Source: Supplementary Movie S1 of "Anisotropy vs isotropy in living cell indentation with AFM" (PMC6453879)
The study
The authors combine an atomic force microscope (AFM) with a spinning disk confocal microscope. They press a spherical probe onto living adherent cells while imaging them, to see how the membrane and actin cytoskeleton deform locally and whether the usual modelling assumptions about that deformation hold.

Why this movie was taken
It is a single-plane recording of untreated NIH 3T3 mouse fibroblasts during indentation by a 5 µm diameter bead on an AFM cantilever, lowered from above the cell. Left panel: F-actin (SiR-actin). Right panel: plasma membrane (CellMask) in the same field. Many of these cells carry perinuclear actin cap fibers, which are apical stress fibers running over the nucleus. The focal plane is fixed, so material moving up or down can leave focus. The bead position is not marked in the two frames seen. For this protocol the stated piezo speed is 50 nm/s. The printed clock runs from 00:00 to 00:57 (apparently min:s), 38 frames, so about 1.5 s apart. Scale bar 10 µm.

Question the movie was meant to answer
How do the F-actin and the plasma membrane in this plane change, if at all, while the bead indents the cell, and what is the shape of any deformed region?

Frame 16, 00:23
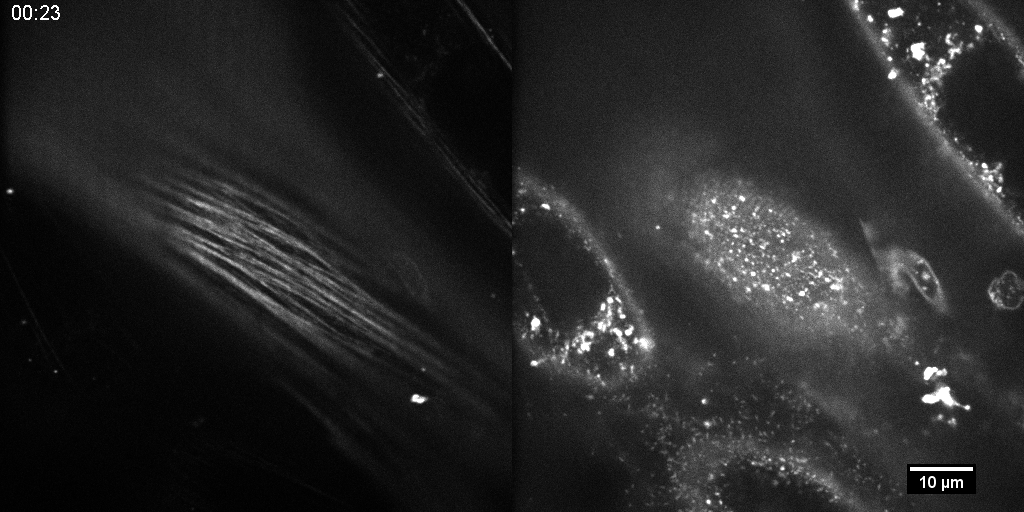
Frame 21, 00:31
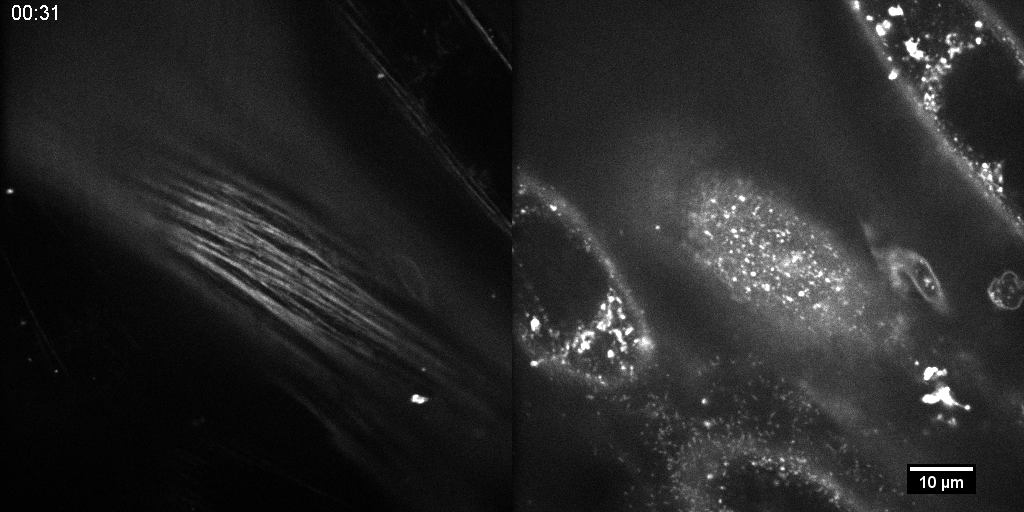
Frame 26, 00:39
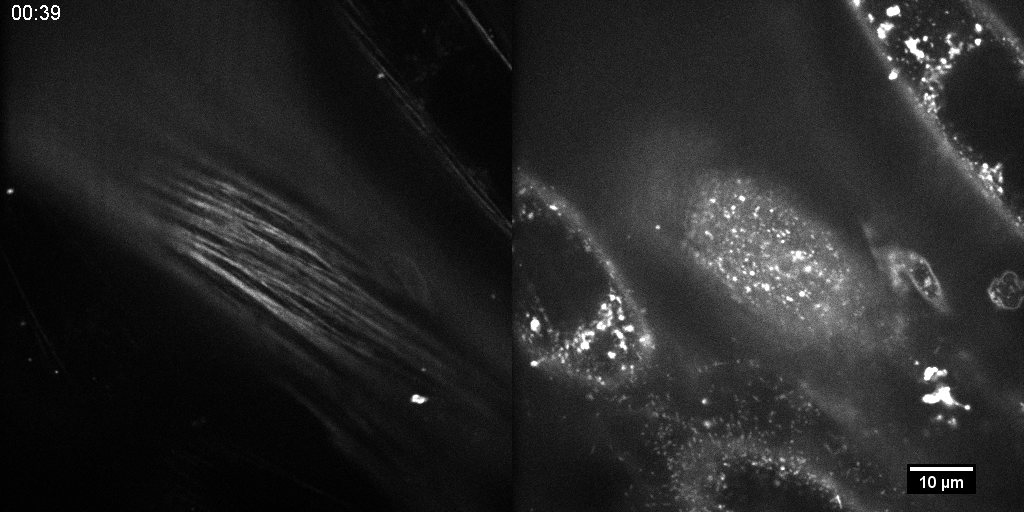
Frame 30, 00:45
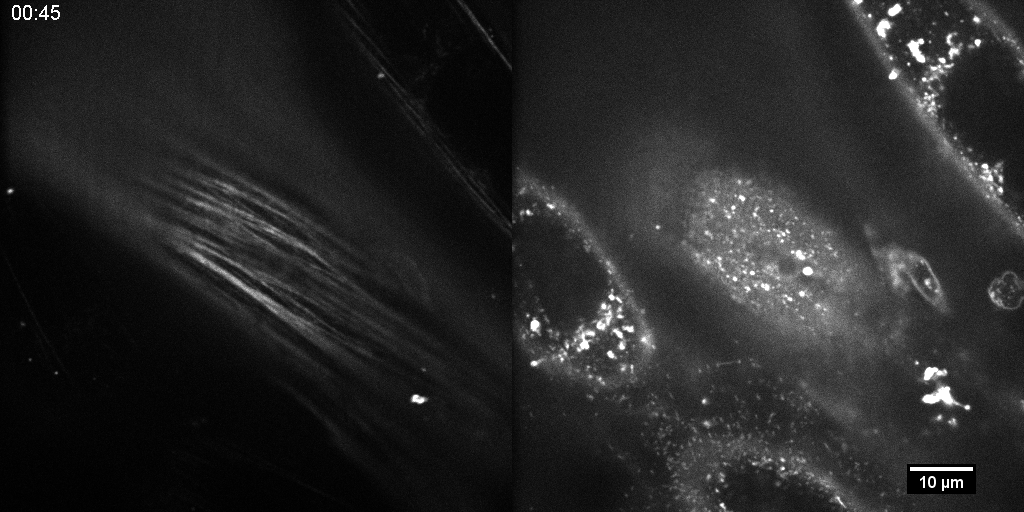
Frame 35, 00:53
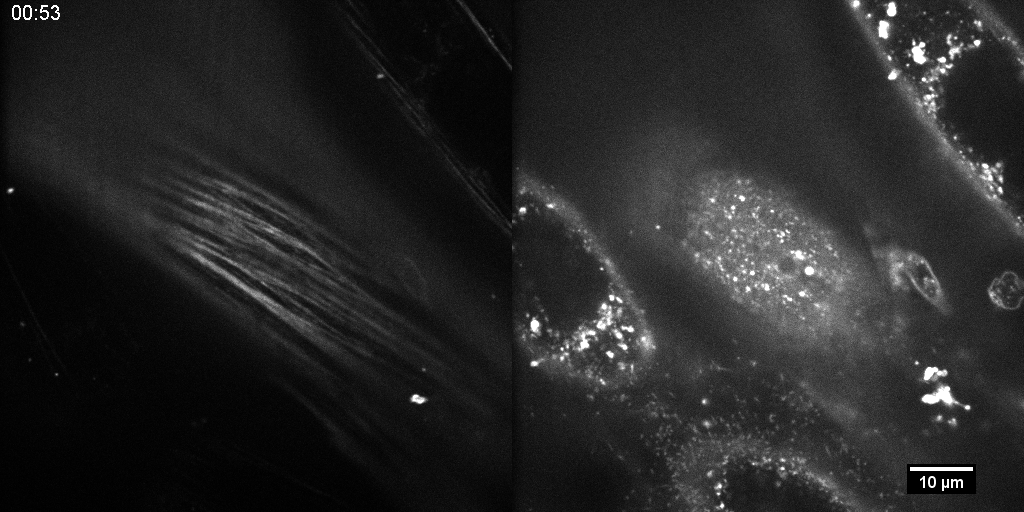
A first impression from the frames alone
Distant stretches of the loaded fibers leave the plane before the contact point does. The notes record SiR-actin dimming toward both fiber ends from about 00:26-00:29, while actin at the contact is still brightening and falls below its start only after about 00:35. The final dimmed band is about 40 µm by 5 µm, far longer than the 5 µm bead. A continuous elastic layer would deform mostly near the bead, whereas tensed cables over the nucleus could sink together over long lengths. The early distant signal may therefore report tension transmitted along fibers before a local dent is visible. Part of the lead is geometric, because sloping ends sit in this plane while the crest starts above it.

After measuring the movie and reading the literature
Pressed actin fibers sink along their length
In one fibroblast, pressing a bead on the actin cables over the nucleus lowers them far beyond the bead; the far parts fade first largely because of where the image plane cuts the arched cables, and the paper's own supplement already says such cables sink as a whole.

Three things could not be tested: the height of the fibers in this cell, a second cell with a cap, and the effect of removing tension. What follows is one indentation in one cell.

Actin cap fibers arch over the fibroblast nucleus. The reader saw that when a bead presses them, distant stretches fade while actin under the bead is still brightening. That is correct. Bleach-corrected actin 16-21 µm to one side is down 0.13 log2 at frame 20, when the contact peaks at +0.17; the contact falls below its start only after frame 24 and ends at -0.78. Fading works inward from about ±15 µm over some six frames, leaving a band about 32-36 by 4.5 µm. Drift is at most 0.2 px, the far parts of the membrane dim too, and the band weakens on unloading along almost the same path, with a small remainder.

Fading first is not moving first. Brightening under the bead begins at about the same time as far dimming at 3-4 SD, though a stricter threshold misses it. A model with an arched fiber whose crest starts slightly above the plane, sinking everywhere at once, reproduces the far-first order. It under-predicts the brightening at the contact, so bead fluorescence or compaction may add to it.

Geometry alone is not enough. A round elastic dent, or a profile ending within 10 µm, fits badly (rms 0.20-0.30), while broad profiles fit at 0.036-0.07. Decaying fits need 19-48% of the contact displacement at 16 µm. Uniform sinking along the axis also fits fairly well (0.085), so the profile shape is not determined. In 2 of 2 cap-free cancer-cell movies no far band appears, but they are a different cell type and the membrane one may include bead light.

Tension remains one possibility. Passive stiff fibers also lengthen the profile in the authors' model. Published theory puts transverse transmission in prestressed fibers in milliseconds, too fast for these frames to resolve.

The source already holds the main point. The Fig. S4 legend says cap fibers 'go deeper as a whole structure', and S4C shows an intermediate profile lowered along the line before the clear dent. What is unreported is the fading order in this movie, mostly optical, and a reach beyond the ±10 µm of Fig. 5, which is uncalibrated and seen once. Interest is low.

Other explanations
1. Local round dent plus slope geometry: about 0.05. For a 0.8 µm dent, Hertz gives 0.03 µm at 16 µm; fits leave 0.20-0.30 rms. Against dismissing it fully: no same-cell height map.
2. Passive stiff-fiber anisotropy without required prestress: about 0.35 as main carrier. For: the authors' model gives a longer profile along the fibers and fits their anisotropy measure (Fig. 6, S6D). Against: their ellipsoidal-cap curves look local (S6E), and no far-field fit to this cell was made.
3. Sinking or tilting of cap plus nucleus: about 0.15 as main cause. Uniform 0.085, tilted 0.068 rms; lateral areas brighten, which opposes whole-cell sinking.
4. Real time lead of the far parts, or real delay at the contact: about 0.05. Per-bin fits gave some far bins an earlier start (f14 versus f16-17), and 6 SD onset puts far first in actin; against, those fits are poor, 3-4 SD gives near-simultaneous onset, and membrane contact (f17-18) precedes the left far part (f19-20).
5. Bead fluorescence adding light at the contact and holding its intensity up: about 0.3 as a contributor. The supplement mentions a bead fluorescence signal (Fig. S10 legend) and the model under-predicts this brightening. It cannot make the far band.
6. Drift, bleaching, refocus or shadow as the cause of the band: about 0.02.

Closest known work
Nearest, opened: PMC6453879 (source). Same: whole-structure sinking of cap fibers, stated and plotted in Fig. S4. Left as new: only the far-first fading order in S1 (mostly optical) and an uncalibrated reach beyond the Fig. 5 window.
Opened passages: PMC3325979, a model in which transverse motion of prestressed fibers is dominated by prestress and transmitted in milliseconds; theory, no AFM dent.
Opened passages: PMC12004926, nonlocal deformation from AFM in live MCF-7 cells, with distance-dependent phase lag; no cap fibers.
Not opened (search openings only): PMC5784156, AFM with side-view light sheet; PMC10695988, F-actin tension sensor.

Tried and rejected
Per-bin fits with free height, amplitude and background fitted many bins badly; their u ranges are not used, and their slight far lead is reported under rival 4. Hertz-based fits in checks used a wrong far-field term and are discarded; a check corrects them. The half-maximum region for S1 membrane dimming caught a speck (1.8 x 1.5 µm). The right-hand membrane is contaminated by a moving bright spot near +21 µm, so its f14-16 detrended onset is not used as a lead. My earlier claim that contact motion starts first is withdrawn: it depends on threshold and possible bead light.

